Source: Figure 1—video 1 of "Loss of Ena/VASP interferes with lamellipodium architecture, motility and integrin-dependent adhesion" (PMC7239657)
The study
The authors use CRISPR/Cas9 to remove the three Ena/VASP family proteins (Evl, VASP and Mena; actin polymerases) one after another from mouse cell lines, and examine migration, protrusions and adhesion.

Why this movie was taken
It is part of the basic 2D migration assay. B16-F1 mouse melanoma cells were seeded at low density on laminin-coated glass, left to adhere for 3 h, and filmed migrating randomly at 37°C. Four labelled panels: B16-F1 (wild-type parent, top left), E-KO (no Evl, top right), EV-KO (no Evl or VASP, bottom left), EVM-KO (no Evl, VASP or Mena, bottom right). Phase contrast, 4x objective, no fluorescent marker. Coloured lines are tracks of selected cells drawn with MTrackJ; the colours only tell tracks apart. Cells that touched each other or divided were excluded from the analysis. The clock is h:min, from 00:00 to 03:00. The methods give one image per 60 s; the file has about 92 distinct frames, so it may show only every second image. Scale bar 300 µm.

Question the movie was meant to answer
How do cells of the four genotypes compare in how far, how fast and along what kind of path they move on laminin?

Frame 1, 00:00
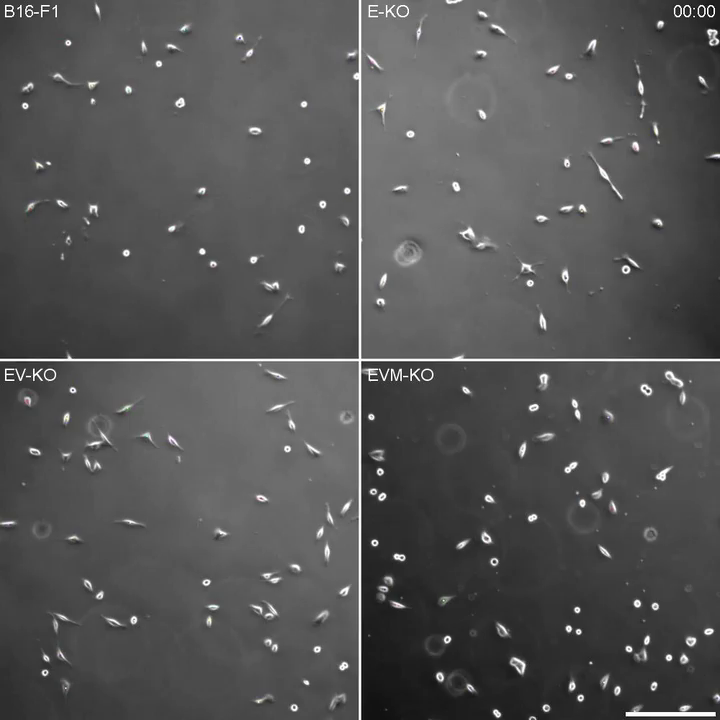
These mouse melanoma cells crawl by pushing out a flat lamellipodium, gripping laminin through integrins and pulling the rear forward. In work on B16-F1 cells, Rac and the Arp2/3 complex build the branched actin network at the front, while Ena/VASP tetramers sit at its edge, at filopodium tips and in focal adhesions, where they speed filament elongation and delay capping. Removing Evl, then VASP, then Mena tests how much migration depends on this activity and whether the paralogues cover for one another.

After 3 h on laminin, each population is mixed. Some cells are still small, round and strongly refractile, so thick and poorly spread; others have spread into spindles or wedges, many drawn out into a thin process that could be a trailing tail. One E-KO cell extends several arms at once and so has no obvious single axis, while another is stretched into a long bipolar spindle. The EVM-KO field holds many round or compact cells, some in touching pairs that may be recent divisions, but spread, elongated cells are there too, so adhesion and polarisation remain possible without all three proteins. Tracks have barely begun, so speed and persistence cannot yet be compared, and thin lamellipodia are probably unresolved at this magnification.

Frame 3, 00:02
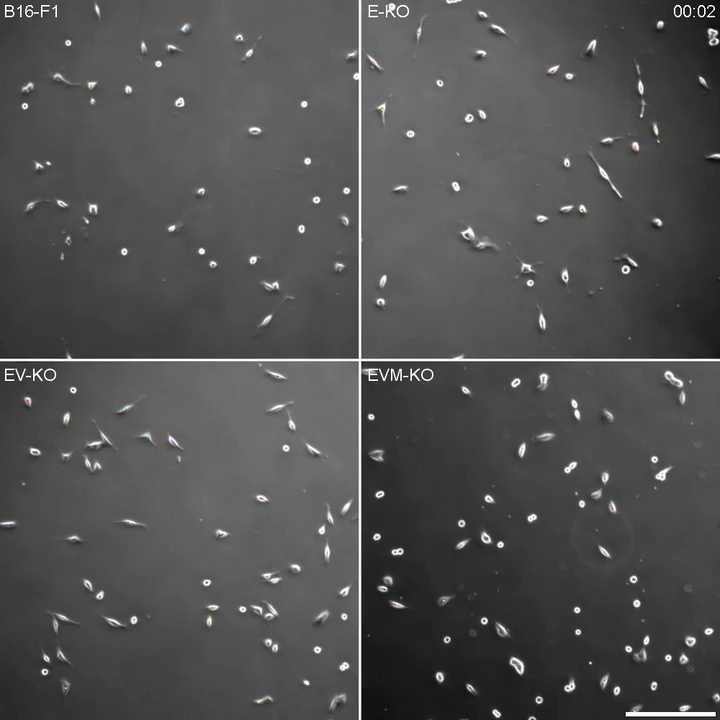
Crawling has barely advanced in any genotype, but loosely held cells are being carried about by the medium. The spread cells, including the multi-armed E-KO cell and the long bipolar spindle, keep their positions and shapes almost exactly. That is expected: migrating B16-F1 cells typically cover only a few micrometres in two minutes, about a pixel here, so this does not separate the genotypes.

Several round, refractile cells, by contrast, appear on bare laminin or vanish, most often in EVM-KO but also in the other knockouts, and one round wild-type cell jumps about 25 µm and then stays put. Lamellipodia could not carry a cell that far so soon, so these are probably unattached cells drifting or settling; the large faint rings that disappear fit cells floating above focus. A touching EVM-KO pair also vanishes, so the earlier note was too quick to read round cells and pairs as poorly spread or newly divided. More loose cells in EVM-KO could reflect weaker adhesion, but also seeding or washing.

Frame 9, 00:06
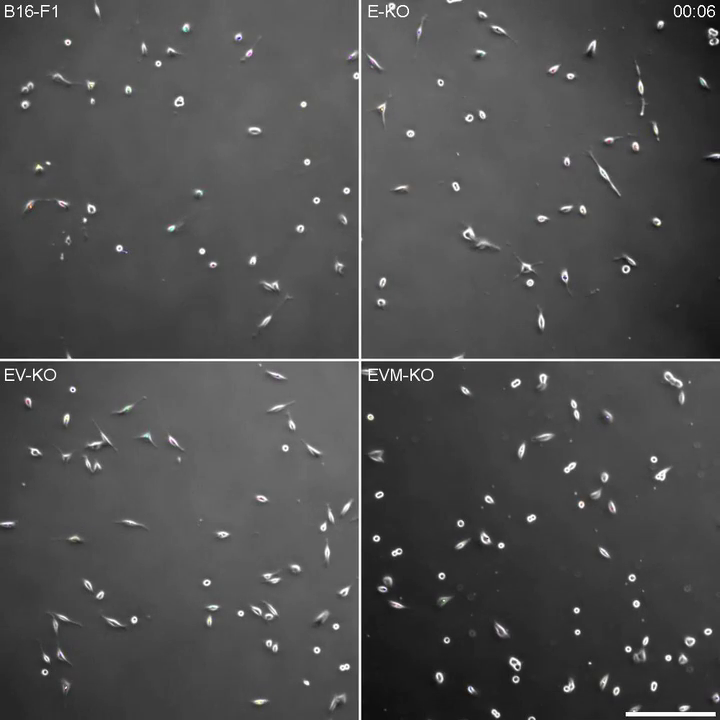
A few cells have begun to travel, but most spread cells are still almost stationary. In wild type, one compact, refractile cell moves steadily, about 20 µm in four minutes. That is quick for B16-F1, so it is either crawling on a thin lamellipodium not resolved here or rolling while weakly attached; shape alone does not separate the two. Spread cells in all three knockouts, including the multi-armed E-KO cell, keep their outlines, so no genotype difference in crawling can be claimed yet.

Loose cells move much farther. In EVM-KO, one round cell disappears and another appears about 200 µm away, probably the same cell drifting. A second seems to drift about 100 µm in the same direction and stop beside a large refractile body, so it need not be a daughter cell. That body has meanwhile become clearly two-lobed, which could be cytokinesis or two clumped cells rounding up. The shared direction supports carriage by the medium rather than Ena/VASP-dependent motility.

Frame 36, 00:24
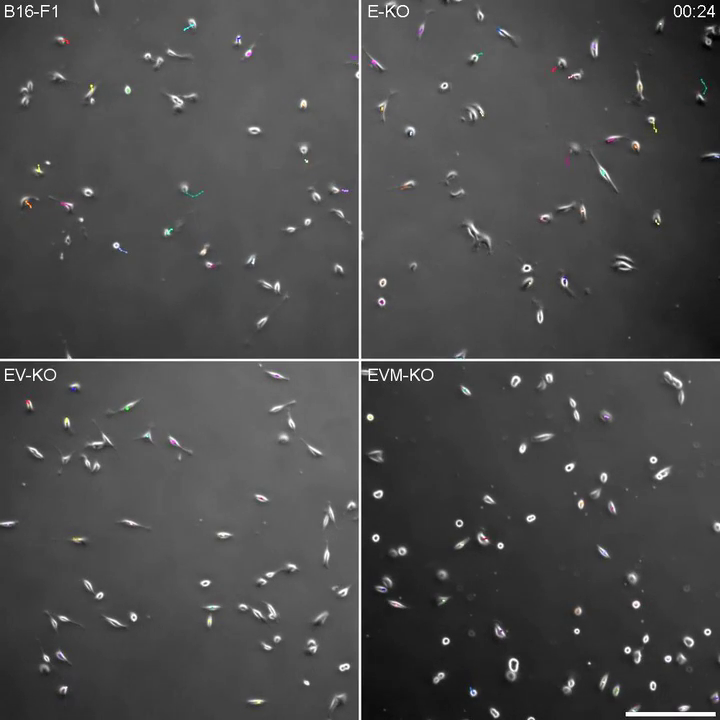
Cells in the wild-type and E-KO populations are now polarising and crawling. Many round wild-type cells have flattened into crescents or wedges, and the fastest tracked cells of both genotypes have moved about 50 µm in 18 minutes. A crescent shape fits a broad Arp2/3-driven lamellipodium, though the thin front itself is barely resolved. So losing Evl alone does not block fast movement, probably because VASP and Mena remain. EV-KO spindles have mostly stayed within a body length. Many EVM-KO cells are still round, though a few have flattened, so adhesion is possible but spreading looks slow. It is too early to rank speeds.

Division continues without Evl: an oval E-KO cell splits by about 00:14, and its daughters become crescents about 60 µm apart by 00:24. The multi-armed E-KO cell withdrew its arms and rounded up, probably entering mitosis. One oval EVM-KO cell has lengthened and become two-lobed, as in cytokinesis.

The EVM-KO cell that drifted in has attached and flattened against the large body, which now looks like one oval, so a clump is forming there. The compact wild-type cell slowed, favouring attached crawling over rolling.

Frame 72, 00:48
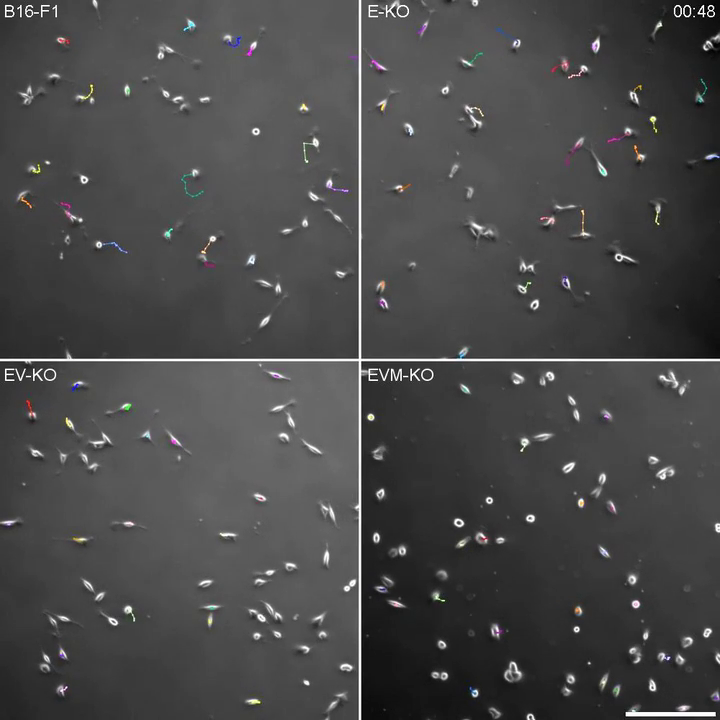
Wild-type and E-KO cells are now turning their polarity into net travel, while most EV-KO and EVM-KO cells still cover little ground. One E-KO cell advances almost straight by about 80 µm in 24 minutes with its body broad across the direction of travel, as expected for a wide lamellipodium. Some wild-type cells run straight, but others curve or turn sharply, probably as the front weakens on one side and rebuilds on another. Fast movement therefore doesn't need Evl. The long E-KO spindle has lost one process and become a teardrop, without much body displacement.

EV-KO spindles mostly hold position, though a few compact cells move 25-35 µm. Some round EVM-KO cells flatten into ovals or wedges, and a few start short tracks, so spreading is slow rather than absent.

The formerly multi-armed E-KO cell, which had rounded up, cleaves in two between about 00:30 and 00:36, so its rounding was mitotic, and its daughters flatten within 12 minutes. The large EVM-KO body is now three-lobed; the cell that drifted in and settled against it supplies one of the lobes, so this is at least partly a clump rather than a dividing cell.

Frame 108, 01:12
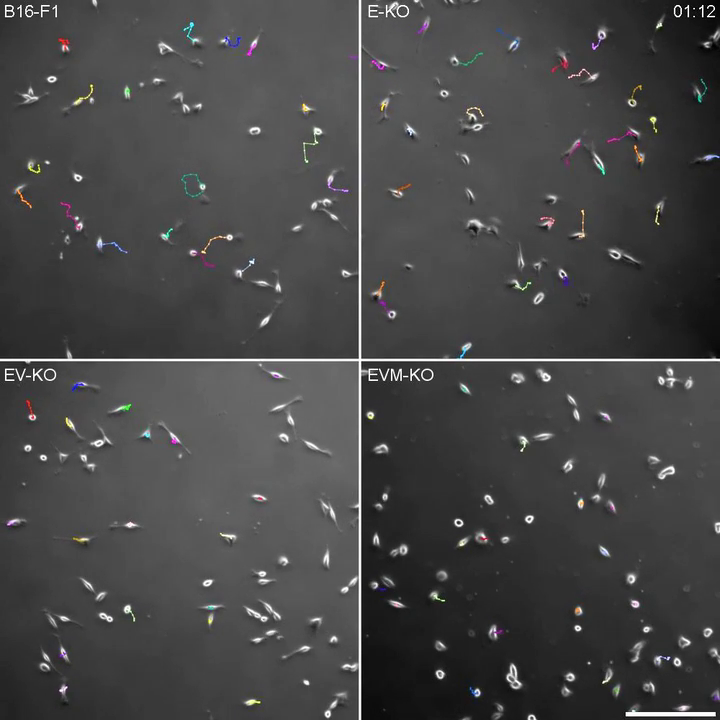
Migration is now fast but intermittent in wild type and E-KO, with cells losing and rebuilding their fronts. One wild-type cell covers roughly 50 µm more and almost closes a circle, ending near its start. A front biased to one side would steer it like that, so high speed need not give net displacement. Other wild-type cells advance 40-60 µm, but one that had been running stalls and spreads. The straight-running E-KO cell also nearly stops, while other E-KO cells make about 40 µm.

A thin E-KO spindle pulls in its processes within about eight minutes and reshapes into a crescent, probably by actomyosin contraction followed by a new lamellipodium. One new E-KO daughter holds its body still while extending a process some 70 µm long, so extension alone doesn't produce travel.

EV-KO and EVM-KO cells mostly remain within a body length despite their elongated shapes, which suggests that weak propulsion or weak adhesion turnover limits them more than lack of an axis. Division is not blocked: an EV-KO spindle rounds up and cleaves by about 01:02, and a rounded EVM-KO cell becomes two-lobed by 00:52. A wild-type cell cleaves at about 00:54, yet its daughters are pressed together so closely at 01:12 that they look like one oval.

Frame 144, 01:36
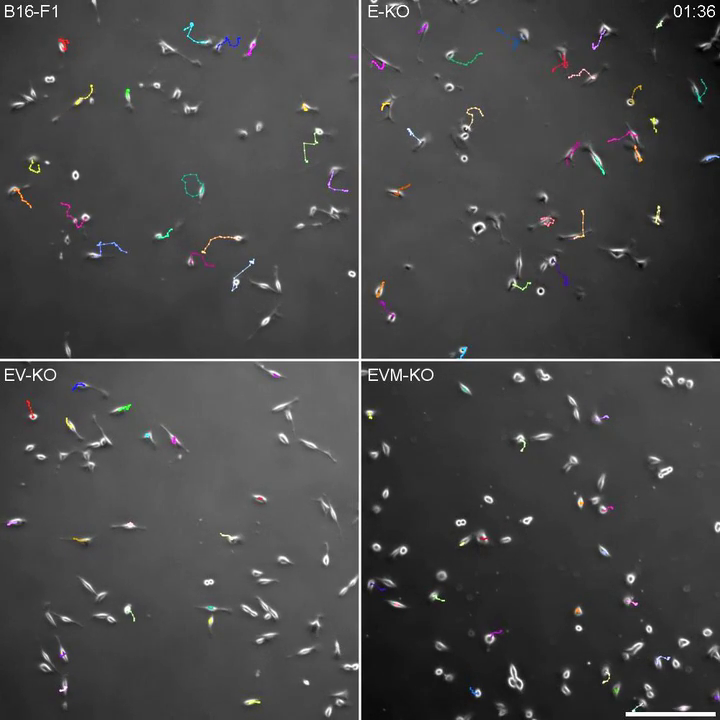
The mobility gap is holding, while division continues even without all three proteins. In wild type, the fastest tracked cell covers about 95 µm of path but reverses from 01:24, so its net gain is only about 35 µm; others make 30-40 µm, and the circling cell nearly stalls. In E-KO, one cell that had barely moved makes about 60 µm and others about 50 µm, while the former straight runner stays put. So individual cells switch between running and pausing, probably as their fronts form and collapse. EV-KO spindles barely move. A few EVM-KO cells advance about 25 µm, so propulsion is reduced rather than abolished.

The wild-type daughters that formed at about 00:54 flatten and part only now, reaching about 60 µm by 01:36. A second wild-type cell cleaves at about 01:26. The EV-KO daughters stretch into spindles. In EVM-KO, the pair that cleaved by 00:24 and then looked like one cell parts at about 01:28, good evidence that division can finish without Ena/VASP. Other round cells become two-lobed in EV-KO and EVM-KO, probably cytokinesis. A broad E-KO cell withdraws into a refractile ball, probably entering mitosis.

The large EVM-KO clump stays lobed.

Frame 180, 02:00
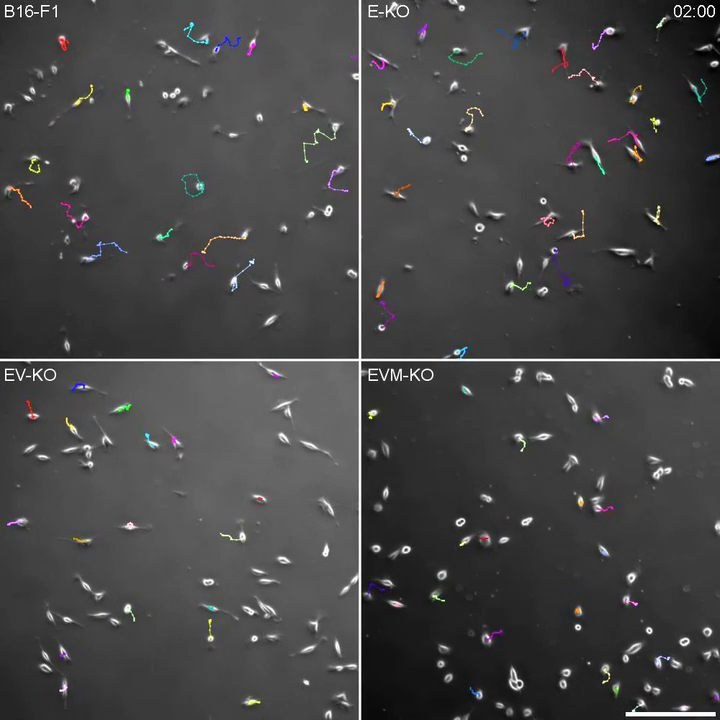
The mobility gap persists, but an EV-KO cell shows that fast runs are still possible without Evl and VASP. After about 01:44 it pulls itself into a compact ball and travels about 60 µm almost straight in some 15 minutes, a wild-type pace, while neighbouring spindles barely shift. Mena may support this run, or the cell may be rolling while weakly attached. EVM-KO cells mostly stay within a body length.

In wild type, one compact cell covers roughly 100 µm of path but turns sharply, so its net gain is nearer 60 µm; probably one front collapsed and another formed at an angle. The circling cell remains parked, alternately flattening and contracting. One E-KO cell also turns sharply, while another retracts its broad front and rounds up, perhaps for mitosis.

Division goes on in wild type and E-KO: the wild-type cell that cleaved at about 01:26 has daughters almost 50 µm apart by 02:00, another wild-type cell cleaves at about 01:46, and an E-KO cell by 01:48. The two-lobed EVM-KO cell now looks like a single oval. Failed division is possible, but a wild-type pair also looked single before parting. A nearby EVM-KO cell that cleaved by 00:52 and then looked single is two-lobed again.

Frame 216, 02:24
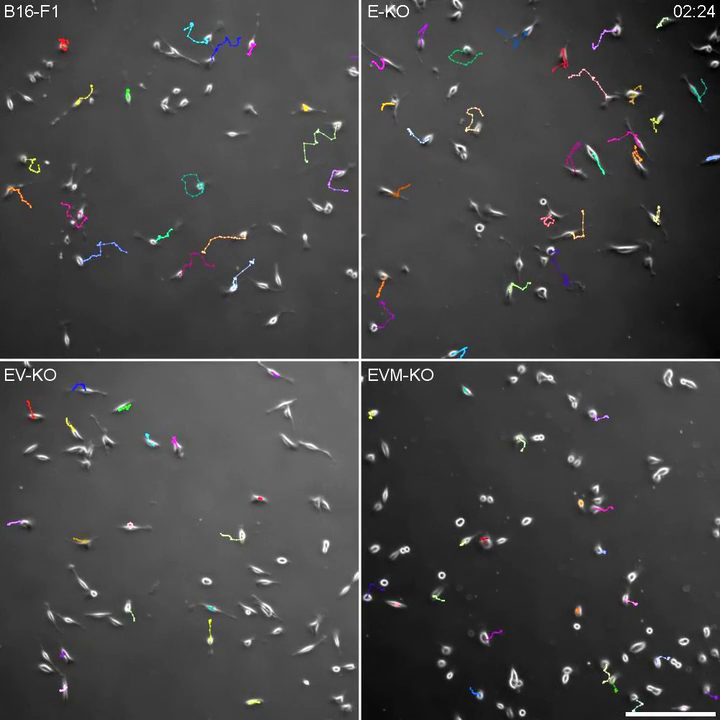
Wild-type and E-KO cells still alternate runs with pauses, so the fastest cells keep changing. One untracked wild-type wedge heads almost straight for about 80 µm in 24 minutes, roughly 3 µm/min, and a few neighbours add 30-40 µm. The circling cell and several former runners stay parked, probably without a stable front. A touching wild-type pair that had drawn in by 02:00 flattens again.

One E-KO cell adds about 55 µm, while another arcs back to within about 40 µm of its start. Curved returns therefore occur with or without Evl, probably through lopsided protrusion. The E-KO cell that had rounded up starts to flatten again undivided, so its rounding was not mitosis.

The EV-KO runner has stopped and lengthened into a teardrop, which supports adhesion and crawling over rolling; its burst was short-lived. Most EV-KO and EVM-KO cells stay within a body length. In EVM-KO, a spindle rounds up by 02:12-02:18 and cleaves at about 02:20, the sequence expected of mitosis and cytokinesis, and another pair is now clearly two cells. An EV-KO two-lobed body, by contrast, now looks like one oval; failed cytokinesis or closely pressed daughters would both fit.

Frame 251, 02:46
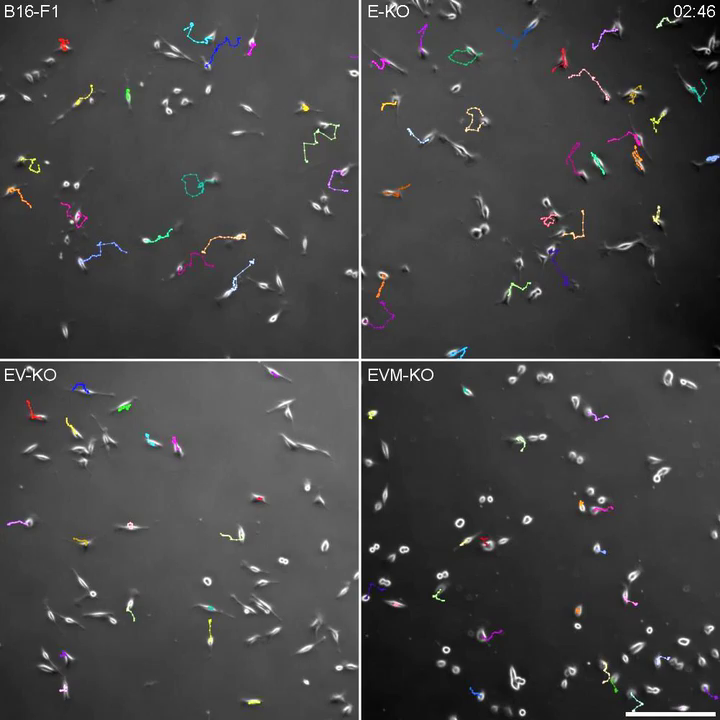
The mobility gap persists, but wild-type and E-KO cells mostly make short moves now. The long-parked wild-type circling cell stretches out of its loop from about 02:32 and advances roughly 45 µm, so its pause was reversible, probably a lost front that has re-formed. Another wild-type cell makes a similar move back toward its own earlier track. One compact E-KO cell adds about 35 µm while bending its path further, and another completes its loop. A few EV-KO cells shift by some 25 µm, but most EV-KO and EVM-KO cells barely leave their places, whether spindle-shaped or round.

Division is clearer than migration here. The E-KO ball, round since about 01:36, splits within about four minutes after 02:24; its daughters enlarge, stay together and begin to flatten by 02:46. Another E-KO pair, probably recent daughters, lengthens into side-by-side spindles, so respreading proceeds without Evl. The wild-type daughters from 01:46, which had spread with long processes, draw in to two compact bodies. In EVM-KO, two cells that had rounded up cleave at about 02:30-02:36, and the pair from 02:20 moves apart. So rounding, cleavage and early separation do not need Ena/VASP.

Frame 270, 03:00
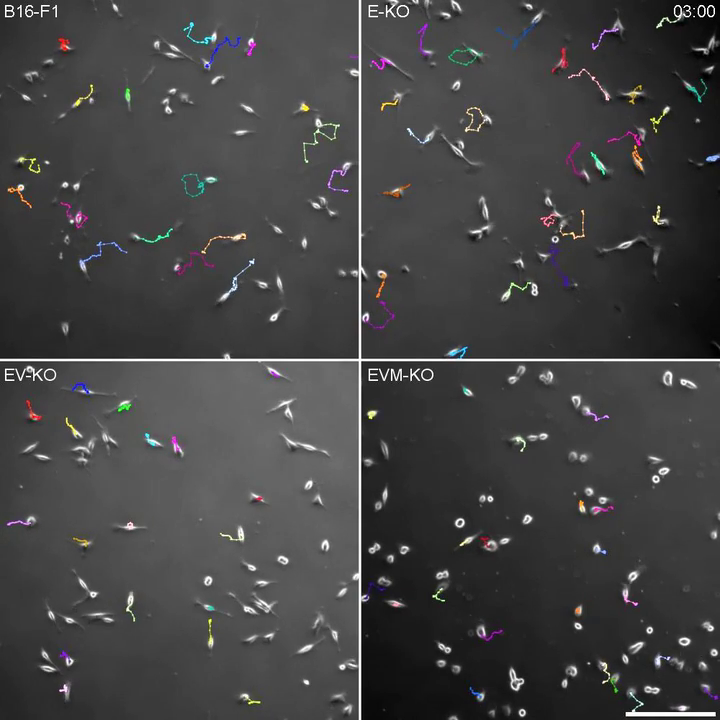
Over three hours, migration has stayed strong without Evl but is clearly weaker once VASP is also lost. Many wild-type and E-KO tracks run for roughly 100-200 µm, often with turns or loops, while most EV-KO and EVM-KO tracks stay below about 80 µm. VASP and Mena therefore probably compensate for Evl, whereas Mena alone does so poorly. EVM-KO tracks are slightly shorter than EV-KO ones, too small a gap to rank from one field. Weaker lamellipodial actin assembly or adhesion could explain the deficit; this movie can't separate them, though later work on B16-F1 cells found slower lamellipodial protrusion in an EVM-KO clone (PMC13582894).

In the last 14 minutes, one wild-type cell advances about 35 µm, another doubles back as it rounds up, and the circling cell contracts into a compact oval. One tracked EV-KO cell shifts about 25 µm.

The E-KO daughters flatten and elongate. Another E-KO pair, formed at about 01:48, draws in to a two-lobed body, so this is not a new cleavage. One EVM-KO clump present from the start parts into two cells, which is no evidence of division, but the daughters that formed at about 02:20 now lie some 35 µm apart.

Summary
B16-F1 cells crawl by repeatedly building, steering and losing an actin-driven front that must grip laminin. At 00:00-00:06 spread cells hardly moved, while loose round cells drifted in the medium, most clearly in EVM-KO. By 00:24 many wild-type and E-KO cells had polarised into crescents or wedges, and the fastest had crawled about 50 µm. From 00:48 they alternated runs with stalls and turns; one wild-type cell nearly closed a circle by 01:12, parked, then left it after 02:24. EV-KO cells mostly stayed as spindles that barely moved, though one ran about 60 µm between 01:44 and 02:00. EVM-KO cells mostly stayed round or oval, with a few short tracks. Division continued in all four genotypes: EV-KO and EVM-KO spindles rounded up, cleaved and left two cells, so it can finish without Ena/VASP. VASP and Mena probably cover for Evl, whereas Mena alone does so poorly. Fronts and adhesions themselves were not resolved.

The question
Partly answered. Wild-type and E-KO cells travel similarly far, many along paths of 100-200 µm, while most EV-KO and EVM-KO tracks stay under about 80 µm. Counting untracked cells too, the gap lies mainly in the active fraction: about one wild-type or E-KO half-hour displacement in five exceeds 30 µm, against under one in ten in EV-KO and EVM-KO. Active cells reached roughly 2-4 µm/min in runs, so average speed must also be lower in the double and triple knockouts. Paths in wild type and E-KO include straight runs, sharp turns and loops. Knockout tracks are too short to judge persistence by eye. EVM-KO is only slightly below EV-KO, which is too close to rank, and one field per genotype cannot exclude clone or seeding effects.

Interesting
1. EV-KO and EVM-KO cells move similarly little but look different: near 03:00, about six hours after seeding, roughly 40% of EVM-KO cells are still near-round against about 25% in EV-KO, where long spindles are common. Mena may support spreading or adhesion when it is the last paralogue. Moderately sure; loose and mitotic cells inflate the round class. Test with timed spreading and wash-off assays, paxillin imaging and Mena re-expression, in several clones.

2. Daughter separation may be slower in EVM-KO. Two wild-type pairs parted about 25-35 minutes after cleavage and one E-KO pair within about ten, whereas two EVM-KO pairs took about 65-70 minutes; another EVM-KO pair needed only some 16. Pairs can look like a single oval meanwhile, in wild type too, so the EV-KO and EVM-KO two-lobed cells that became ovals need not be failed divisions. Low confidence, because the pairs are few and other E-KO daughters lingered. Test by following histone-labelled cells from anaphase and measuring traction.

3. Wild-type and E-KO cells sometimes loop, which probably reflects a front that stays biased to one side. Sure of the loops, unsure of the cause. Test by measuring track curvature alongside Lifeact and Arp2/3 imaging, with local photoactivation of Rac.

